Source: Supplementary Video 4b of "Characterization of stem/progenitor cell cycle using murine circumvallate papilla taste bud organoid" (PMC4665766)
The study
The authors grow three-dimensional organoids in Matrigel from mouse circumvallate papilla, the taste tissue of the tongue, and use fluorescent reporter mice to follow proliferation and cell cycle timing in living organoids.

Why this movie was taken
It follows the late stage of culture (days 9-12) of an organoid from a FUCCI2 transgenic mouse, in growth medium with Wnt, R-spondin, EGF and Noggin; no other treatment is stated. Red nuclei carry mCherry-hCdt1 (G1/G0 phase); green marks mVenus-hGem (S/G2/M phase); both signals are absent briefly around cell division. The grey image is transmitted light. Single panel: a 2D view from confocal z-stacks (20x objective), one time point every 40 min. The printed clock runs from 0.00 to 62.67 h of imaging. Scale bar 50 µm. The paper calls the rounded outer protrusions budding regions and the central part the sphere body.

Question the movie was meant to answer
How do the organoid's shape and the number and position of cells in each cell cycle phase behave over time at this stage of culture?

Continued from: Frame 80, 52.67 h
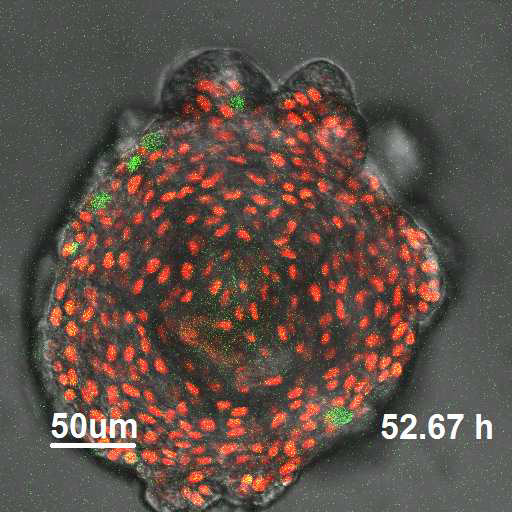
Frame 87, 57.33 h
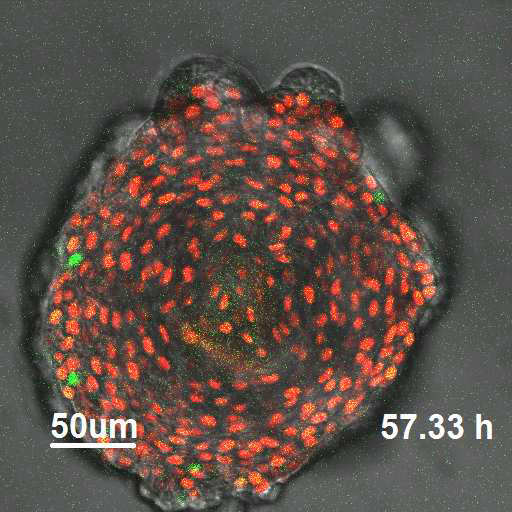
The rim has completed its burst of probable divisions and, after a brief lull, a new set of cells enters S phase. All three spread hGem patches, two on the upper-left flank and one on the lower-right rim, are gone by 53.33 h. This fits APC/C clearing hGem at mitotic exit, though no daughters can be followed. By 54.00 h few hGem cells remain.

Two left-side cells then switch reporters. The left-flank nucleus that carried both at 52.67 h and another farther down are hGem-dominated by 56.00 h and bright by 57.33 h, as hGem accumulates. Weaker hGem cells appear in the lowest bud and on the upper right flank.

The upper-left cell that became hGem-only by 52.67 h nearly doubles its hGem area at 54.00 h with its total signal unchanged, and is gone by 54.67 h, so it too probably reached mitosis. It had carried both reporters for several hours before.

The upper buds shift sideways and retreat about 4 µm without visible net growth. The diffuse core signal strengthens in both channels. Sphere-body nuclei remain hCdt1-positive.

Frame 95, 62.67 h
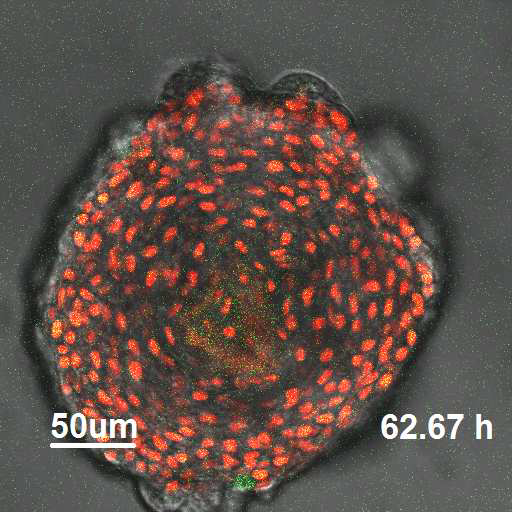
The last cycling cells in this plane reach probable mitosis with almost none replacing them, leaving the rim overwhelmingly in G1/G0. The left-flank cell that was hGem-dominated by 56.00 h spreads at 60.00 h and is nearly gone by 60.67 h. The upper-right-flank cell spreads at 59.33 h and vanishes by 60.00 h; one in the lowest bud does so between 62.00 and 62.67 h. Beside it, a nucleus carrying both reporters at 57.33 h becomes hGem-positive by 59.33 h and spreads at 62.67 h, supporting a visible hGem phase of about 3-6 h. The lower left-flank cell disappears without captured swelling. No daughters are resolved.

Cycling has not stopped altogether: the 3D view at 62.00 h still shows about 20 hGem cells, mainly on the left side and in the upper buds. Compared with the hGem clusters at 0 h, proliferation has nevertheless fallen sharply, perhaps through differentiation or growth limits.

Growth has stopped too. The outline is about 5% smaller in area than at 44-47 h, and both upper buds retreat about 3 µm. In the core, nuclei are still present but lie in a diffuse signal that has more than doubled in the hCdt1 channel since the late 40s, possibly degenerating cells or autofluorescent material.

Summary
The organoid is an epithelium derived from taste progenitors. Its cells cycle mainly at the rim and in the buds, while the sphere body stays mostly in G1/G0. At 0 h it was lobed and about 200 µm wide. hGem cells (S/G2/M) peaked near 3-5 h, when roughly 40 or more lay in this plane, and then fell steeply: in the 3D view of the same organoid, hGem dropped from about 44% of labelled nuclear area at 4 h to 15% at 12 h and 5-6% at 30 h. Meanwhile bud cells went through asynchronous rounds: hCdt1 was lost as hGem rose at S-phase entry, and hGem then spread and vanished, probably at mitosis. Single cells that could be followed were visibly hGem-only for roughly 3-6 h before spreading, with at least one near 2 h. The outline reached about 260-270 µm by 30 h, some 65% larger in area, with cell production probably contributing, although some buds extended while mainly hCdt1-positive. By 30-33 h body nuclei had lined up in rings around a darkening core, and from 30 to 40 h the side buds blended into a smoother outline. Growth peaked at 44-47 h. A small late rise in hGem ended in a burst of probable divisions near 49-53 h. The organoid then shrank by about 5% in area and ended as a rounded body packed with hCdt1 nuclei. Its cells had shifted strongly, but not completely, from proliferation toward G1 or cell-cycle exit.

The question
The movie answers it clearly for shape and position, and partly for number. The shape changes from lobed (0 h) through larger and still budded (16.67-30 h) to rounded with remnant buds (40-62.67 h). hGem cells sit at the surface and in buds, while hCdt1 cells fill the body and later nearly everything. In this plane, hGem nuclei fall from about 30-45 in the first 5 h to about a dozen at 24 h and 4-8 at 30-45 h, rise briefly to 10-14 near 48-50 h, and end at one to three. Visible hCdt1 nuclei rise from about 110 to just over 300 by 45-48 h and then level off, timing that matches the end of growth. The plane undercounts cycling: in 3D, about 35 hGem cells remain at 40 h and about 20 at 62 h. True cycle lengths and G1 versus G0 remain unresolved, because cells leave the plane and no daughters were followed.

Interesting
1. *A layered, quiescent body.* Elongated nuclei turn tangential to the centre at about 30 h and stay so. Mouse lingual organoids grown with EGF, Noggin and R-spondin1 show the same plan, with Ki67 and keratin 5/14 at the periphery, flattened cells inside and a stratum corneum in the middle (PMC4783902). That makes stratification likely here, though this organoid comes from taste tissue and no differentiation marker is imaged. Test with p63, Ki67, keratin 5/13 and taste-cell markers, plus EdU pulse-chase.

2. *A core haze in both channels.* It appears at about 48-50 h, keeps rising to the end and is absent from the surrounding body, while core nuclei persist. It could mark dying cells or keratin debris. Low confidence, since autofluorescence would look similar. Test with a caspase-3 or viability dye, keratin staining, and reporter-negative organoids.

3. *A bud whose cells circle together.* In 3D, cells of the large upper left bud move round it at about 20° per hour from roughly 13 h until about 32 h, then stop, while the body does not turn. This explains why nuclei enter and leave the plane there. Persistent rotation that depends on collective migration is known in mammary organoid alveoli (PMC10903482). Why it stops here is unknown; crowding is a guess. Test by blocking cell-cell adhesion or contractility.

4. *Buds that extend without visible division, then merge or retreat.* Luminal pressure, rearrangement or tension could shape them, with proliferation supplying cells. Extension of a mainly hCdt1-positive bud is well supported (8.67-12 h, about 10 µm); the mechanism is a guess. Test with membrane-labelled 3D tracking, S-phase block, myosin inhibition and luminal puncture. Fresh medium or Matrigel would test whether growth limits cause the later arrest and rounding.

